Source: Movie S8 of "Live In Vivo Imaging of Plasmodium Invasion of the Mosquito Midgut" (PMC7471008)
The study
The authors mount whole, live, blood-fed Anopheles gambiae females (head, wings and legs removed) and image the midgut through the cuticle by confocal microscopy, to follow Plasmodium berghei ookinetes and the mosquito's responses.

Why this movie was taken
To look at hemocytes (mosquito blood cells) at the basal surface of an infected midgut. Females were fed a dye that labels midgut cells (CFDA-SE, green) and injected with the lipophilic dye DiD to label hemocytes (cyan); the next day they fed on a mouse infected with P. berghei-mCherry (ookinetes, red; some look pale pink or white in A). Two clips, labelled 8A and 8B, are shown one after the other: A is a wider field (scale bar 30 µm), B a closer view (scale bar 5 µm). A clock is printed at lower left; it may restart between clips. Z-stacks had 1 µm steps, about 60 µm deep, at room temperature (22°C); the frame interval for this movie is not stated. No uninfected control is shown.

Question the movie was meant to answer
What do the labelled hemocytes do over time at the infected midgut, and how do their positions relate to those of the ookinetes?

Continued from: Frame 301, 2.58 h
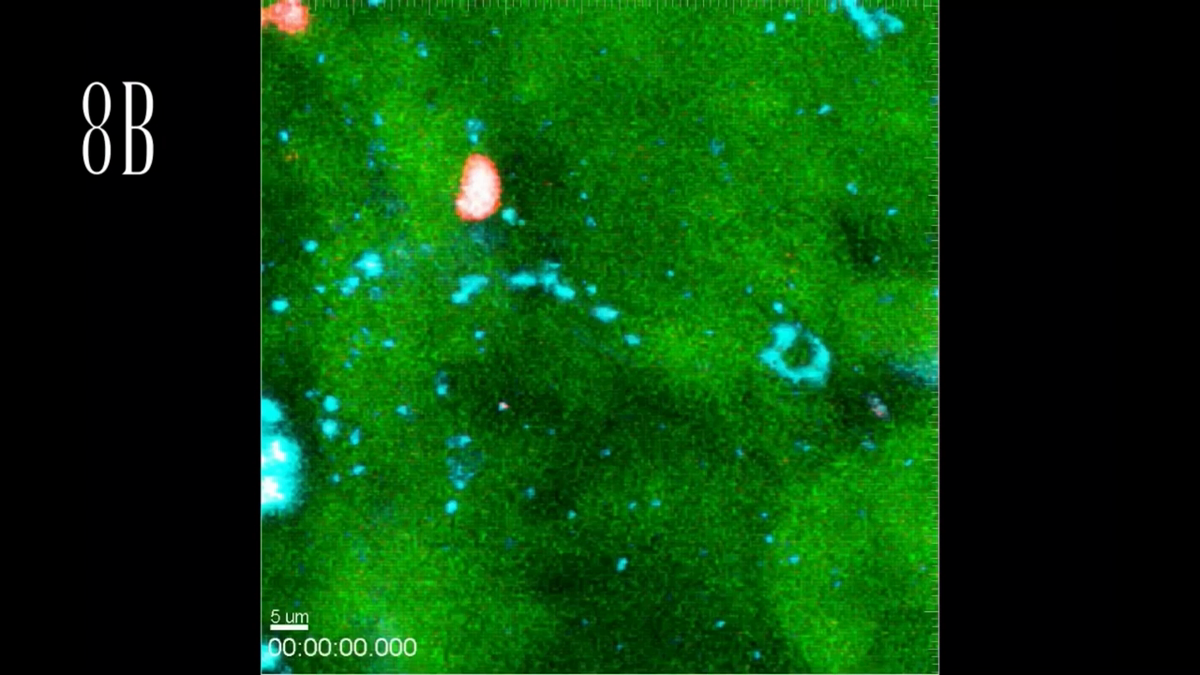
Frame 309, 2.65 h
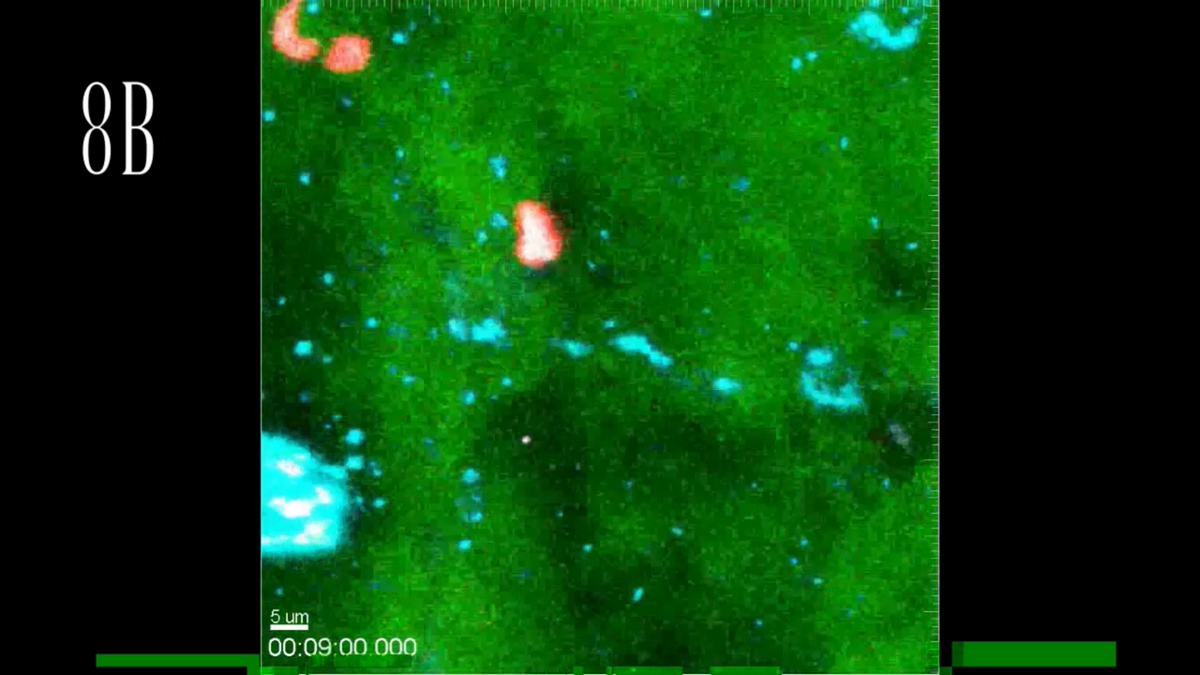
The labelled layers at this midgut site are sliding over one another, so most of this movement is probably tissue motion, perhaps from muscle contraction, rather than hemocytes or parasites migrating. Over 9 clock minutes, many scattered DiD specks and the ring-like hemocyte shift about 5–6 µm. The central ookinete and its rounded neighbour in the corner both shift about 10 µm in nearly the same direction, which favours a shared carrier over independent gliding. A curved second parasite comes into view beside that neighbour.

The broken DiD chain and a cluster trailing it travel farthest, roughly 16 µm with their order kept. They therefore probably ride one structure, such as a muscle fibre or trachea, rather than being separately moving vesicles. The chain passes the ookinete, its nearest gap widening to about 10 µm.

The ring-like hemocyte opens into a crescent with a separate spot, through remodelling or a change of depth. The ookinete becomes slightly bean-shaped and stays bright, with no hemocyte surrounding it. The large DiD mass at the margin shifts further into view, which need not mean recruitment.

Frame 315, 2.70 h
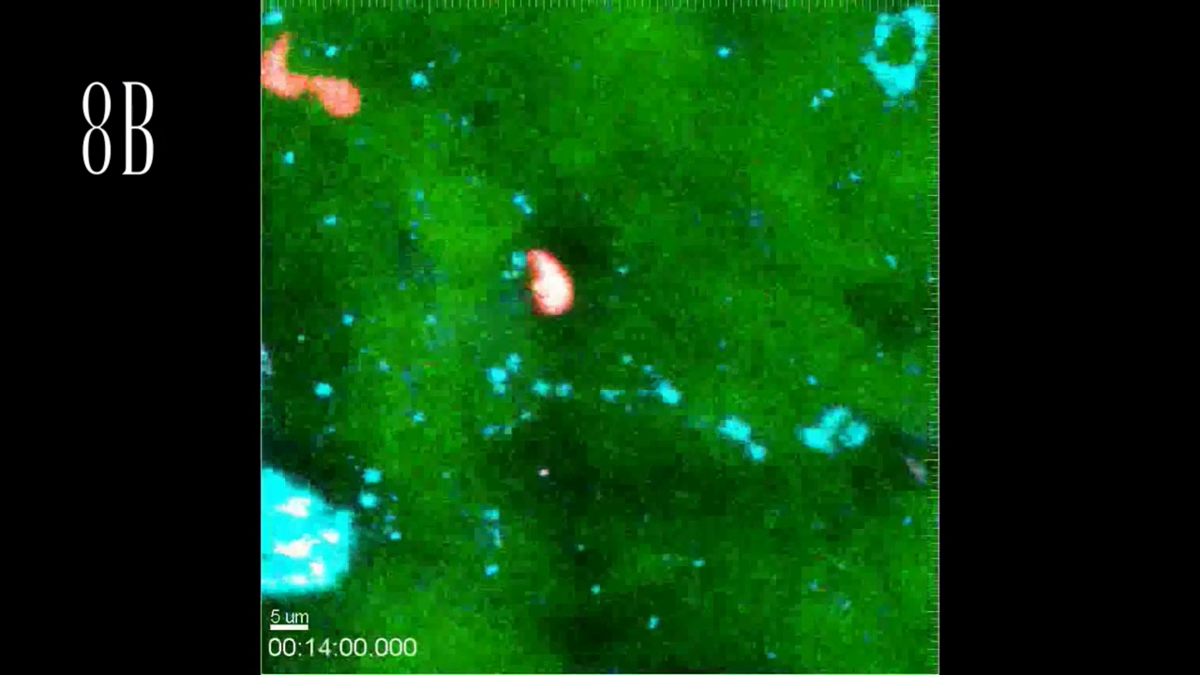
The labelled structures at this site now drift together, so the tissue layers slide far less over one another than before. In five clock minutes the central ookinete, most specks, the large DiD mass and the ring-like hemocyte all shift about 5–7 µm, and the gap between chain and parasite stays near 9–10 µm.

Against that shared drift, the hemocyte beside the chain changes from a crescent to a ring to a compact lobed body, probably remodelling in place. The chain keeps its order, but its trailing bar breaks into separate dots, fitting vesicles or a beaded process on a carrier.

The central ookinete narrows at one end, suggesting flexing or tilting, and stays bright. Small DiD dots now abut it and travel with it; they could be hemocyte-derived vesicles, but no hemocyte body approaches.

The two corner parasites merge, separate and end joined in an S about 15 µm long. The wide view of this same moment shows them as two ookinetes, one curved and one rounder, sliding apart, so the S is two neighbours overlapping in projection.

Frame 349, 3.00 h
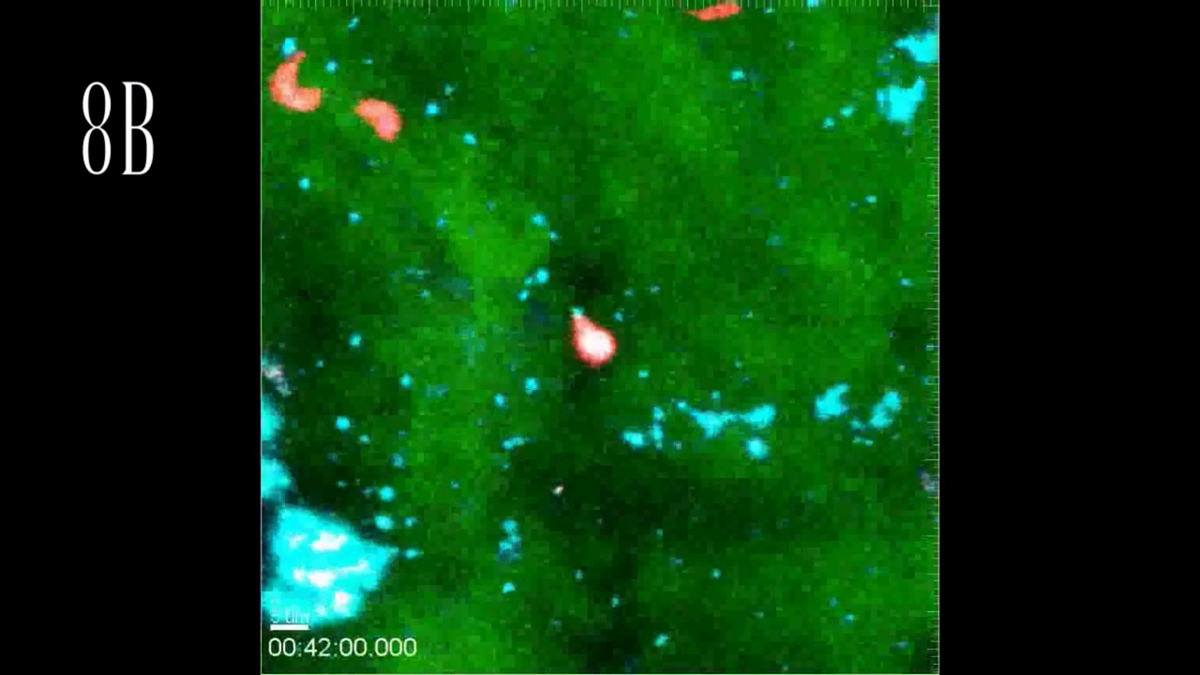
The DiD chain is shortening, which looks more like a hemocyte process being retracted than beads riding a passive carrier. Over 28 clock minutes it contracts from about 29 to 19 µm and thickens into a branched strand, while the cluster I called its tail stays with the background specks. That weakens my muscle or trachea reading, although part of it leaving the imaged depth remains possible. The hemocyte beside it opens into two lobes, and the large DiD mass sharpens to a point, its edge advancing about 4 µm past the local specks, probably by spreading.

The central ookinete slips back about 3 µm, then advances nearly 9 µm past a nearby fixed spot. A corner parasite shares its sideways reversal, so a common layer probably carries both, but only the central one adds clear extra travel, plausibly slow gliding. It becomes a teardrop and leaves most of the adjoining DiD dots behind, so they were not firmly attached. It stays bright, about 10 µm from the chain, and no hemocyte engages it.

The two corner ookinetes draw apart again into a C and a bean.

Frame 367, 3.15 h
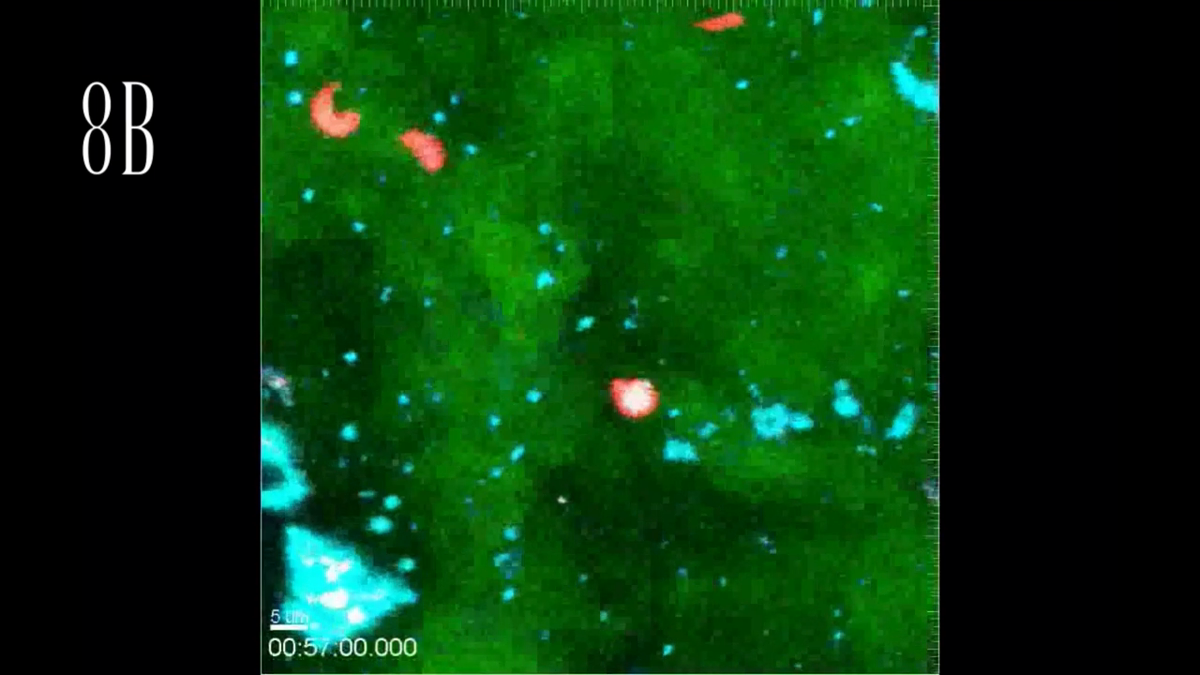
The gap between the central ookinete and the DiD chain closes because the parasite moves, not because a hemocyte is recruited. Over 15 clock minutes the ookinete drifts steadily about 9 µm, and its gap to the chain narrows from roughly 10 to 4 µm. It changes from teardrop to bean to round, consistent with flexing or tilting, and stays bright with no hemocyte engaging it.

Both corner ookinetes and the near end of the chain share its sideways shift of about 5–7 µm, while most specks and a third parasite move under 2 µm. This fits a common tissue layer carrying them, so I favoured process retraction too strongly. Only the central parasite's extra 4 µm or so toward the chain suggests slow gliding, though uneven wall deformation remains possible.

Part of the chain still contracts into a star-like body, perhaps a rounding hemocyte. At the margin, the large DiD mass extends its point about 4–5 µm past local specks, while two lobes above it join into a hollow C about 11 µm tall, probably one ring-like hemocyte entering view. Neither approaches a parasite.

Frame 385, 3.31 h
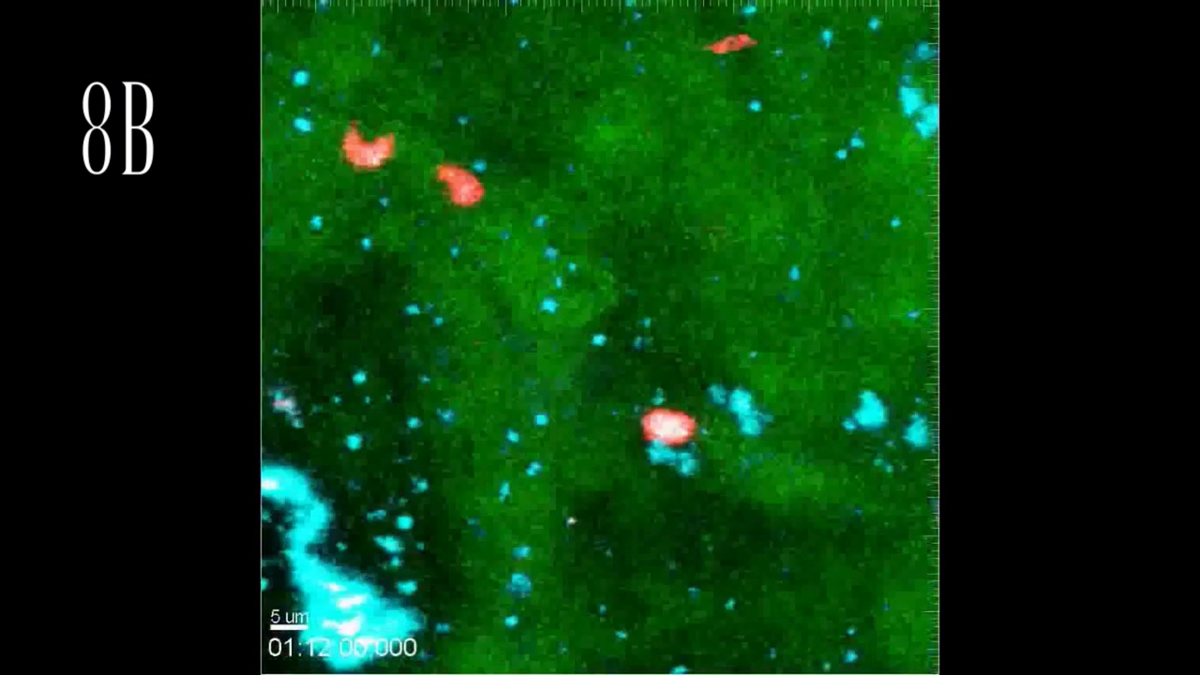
DiD-labelled material and the central ookinete now converge, and this time the labelled material does much of the moving. Over 15 clock minutes, mostly the last ten, the star-like body moves about 7 µm against the local drift, cutting its gap to the parasite from roughly 12 to 3 µm. The fragment beside it comes to abut or overlap the ookinete. The rest of the chain stays behind, so this body is probably a small hemocyte or cell process moving independently, though uneven wall deformation remains possible and projected overlap is not proof of contact. The ookinete lengthens from round to oval and stays bright, with no sign of engulfment or lysis.

The central and both corner ookinetes share a sideways shift of about 3 µm beyond the specks, which favours a common layer and weakens my case for slow gliding. The corner C does turn, probably by flexing or rolling.

At the margin, the ring-like hemocyte splits into lobes, re-forms and finally joins the large DiD mass, whose tip now merely follows the drift. They could be two touching hemocytes or one cell.

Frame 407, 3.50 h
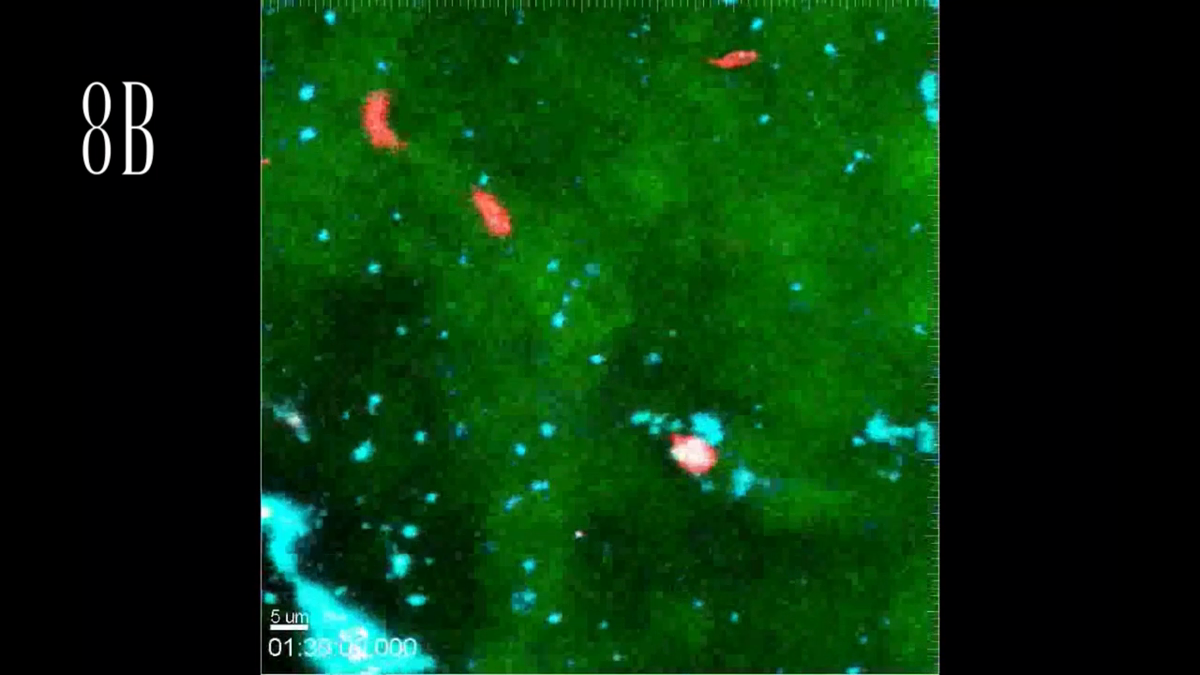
The curved corner ookinete now behaves as an independently motile parasite, whereas its rounder neighbour appears to ride the same tissue as the central one. Over 18 clock minutes, the curved one turns and opens from a tight C into a gently curved rod, moving about 5 µm against the specks' drift. Turning plus this divergence fits actin–myosin gliding, although tilting could contribute to the shape change. The rounder one travels almost 4 µm beyond the specks' drift, but in step with the central ookinete: their spacing holds near 43 µm, and they tremble together from minute to minute, which the curved one does not. The corner pair's separation grows from about 13 to 20 µm. The thin ookinete simply follows the specks, which probably lie in another layer.

DiD-labelled material passes around the central ookinete. The star-like body closes the remaining gap and abuts one side, with small dots trailing past the parasite, while the fragment once touching the opposite side slides away. These opposed paths suggest separate hemocyte processes or small bodies probing in passing, though tissue shear at different depths remains possible. Labelled material lies on two sides but forms no enclosing ring, and the rounded parasite stays bright, giving no evidence of engulfment or lysis.

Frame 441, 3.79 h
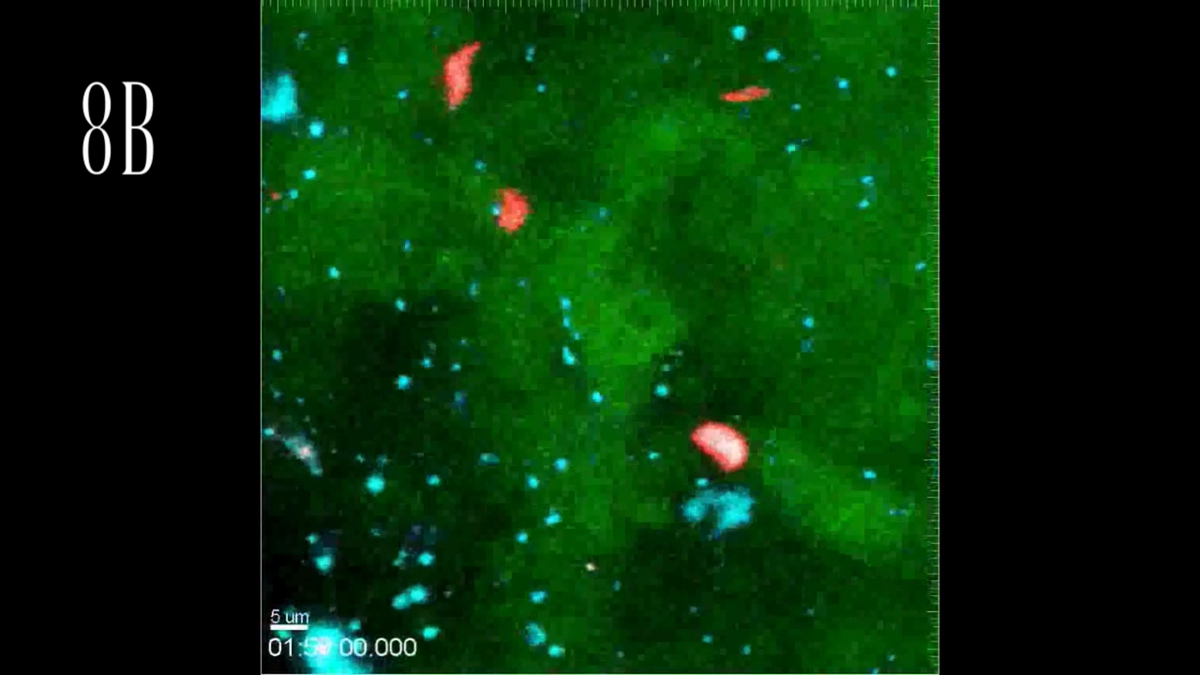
The encounter at the central ookinete ends without engulfment. The star-like DiD body disappears from one side while labelled material builds up on the opposite side, touches the parasite, then forms a two-lobed patch about 9 µm wide. The body may have crossed the parasite and joined the fragment, so my two "opposed" pieces could be parts of one hemocyte, though one may simply have left the imaged depth. A gap of about 3 µm then opens, and the ookinete changes from round to bean-shaped and stays bright.

All three larger ookinetes move against the specks' drift, so a common layer probably contributes. One corner parasite adds roughly 8 µm beyond its neighbour's shift, mostly in one mid-interval burst while its curvature changes, again suggesting gliding.

The large DiD mass splits, and one part rounds up and moves well past the specks, consistent with a hemocyte detaching. It heads away from the parasites, whereas another DiD body enters near the corner ookinetes but stays some 20 µm away.

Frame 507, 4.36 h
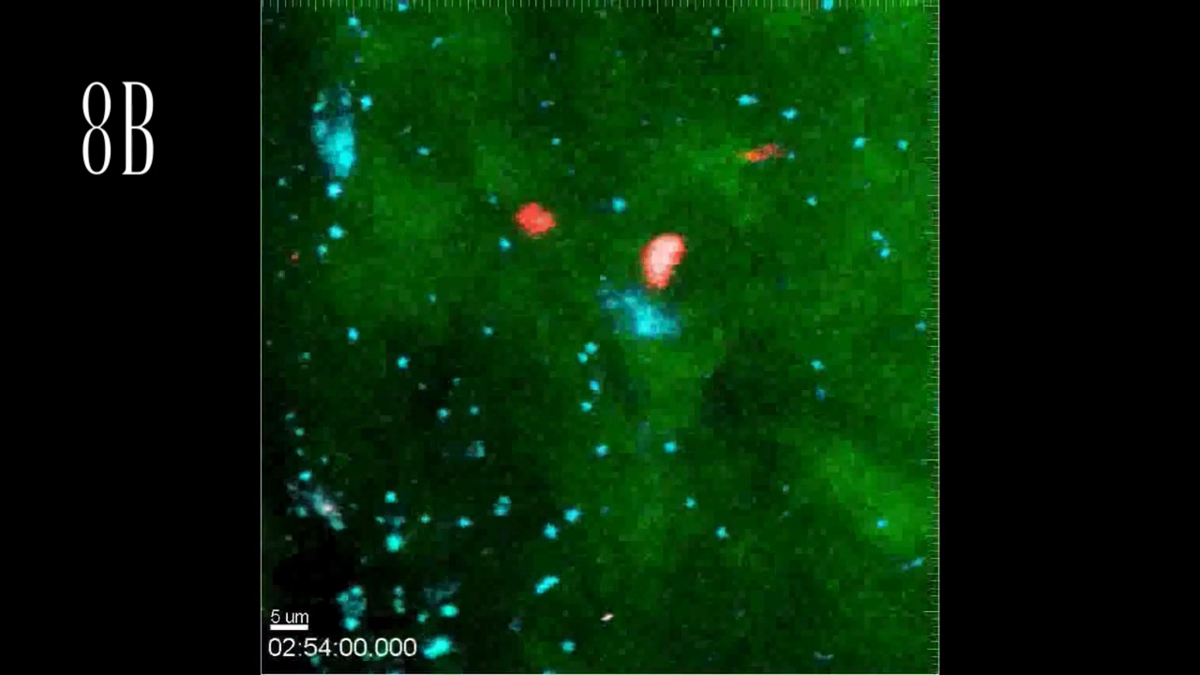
The central ookinete suddenly moves, and the DiD-labelled hemocyte moves with it, so the encounter I called finished resumes. Having kept about 42 µm from the rounder parasite, it covers roughly 16 µm between 2:12 and 2:15 and keeps going, cutting that distance to about 25 µm, while the rounder one hardly shifts and the specks drift less than 2 µm the other way. About 5 µm/min matches ookinete gliding speed reported in living midguts (PMC4286792). The curved corner parasite surges out of view in the same minutes, but in a different direction, so one rigid tissue shift cannot explain both, though a local contraction could contribute.

The hemocyte jumps nearly 20 µm in those three minutes, far faster than hemocytes otherwise crawl here, and then overlaps the parasite. It was therefore probably dragged along while attached, or carried with it. It appears along one flank by 2:25, shows on opposite sides at 2:35–2:45, and ends just behind. No complete ring forms, and the ookinete flexes and stays bright, so engulfment or lysis is not evident.

The rounder ookinete elongates and re-rounds with little net travel, and the thin one follows the specks. Another hemocyte-like body shifts inward but remains nearly 30 µm from a parasite, so hemocytes still do not gather.

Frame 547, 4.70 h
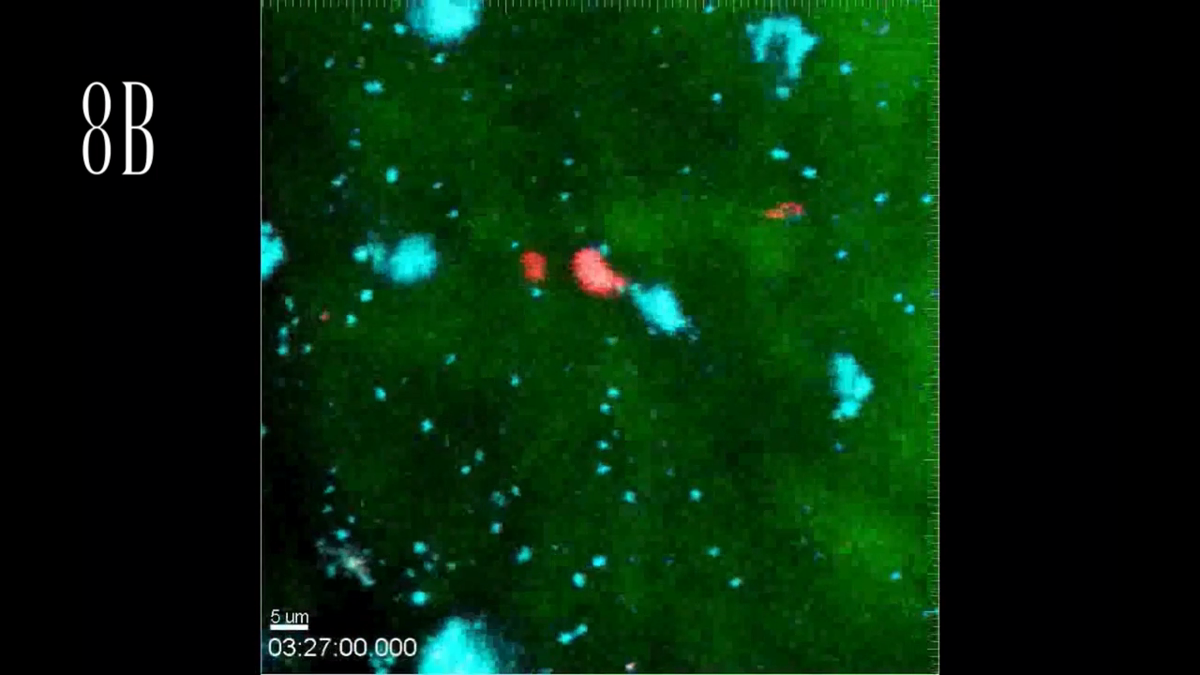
The hemocyte keeps rejoining the central ookinete, strengthening the case for sustained contact or following. Over 33 clock minutes the parasite moves about 13 µm against the specks' drift. The hemocyte first drops some 4 µm behind, catches up, touches it with a pointed edge and briefly abuts its flank, then stretches out behind the parasite's tapered end. These changing positions argue against rigid carriage. The ookinete flexes and stays mCherry-positive, with no enclosing ring, so engulfment or lysis is not evident.

The two larger ookinetes close from about 18 to 8 µm. The rounder and thin ones largely follow the specks, so the central one does the moving, most simply by continued gliding at a slower pace.

More hemocytes now lie within this close field. One closes on the rounder parasite, from roughly 29 to 16 µm, while others appear at several margins. The wide view of the same period shows no rise in hemocyte number across the gut, so these are cells shifting position, by crawling, drift or depth change. Without an uninfected control, this does not establish recruitment by parasites.

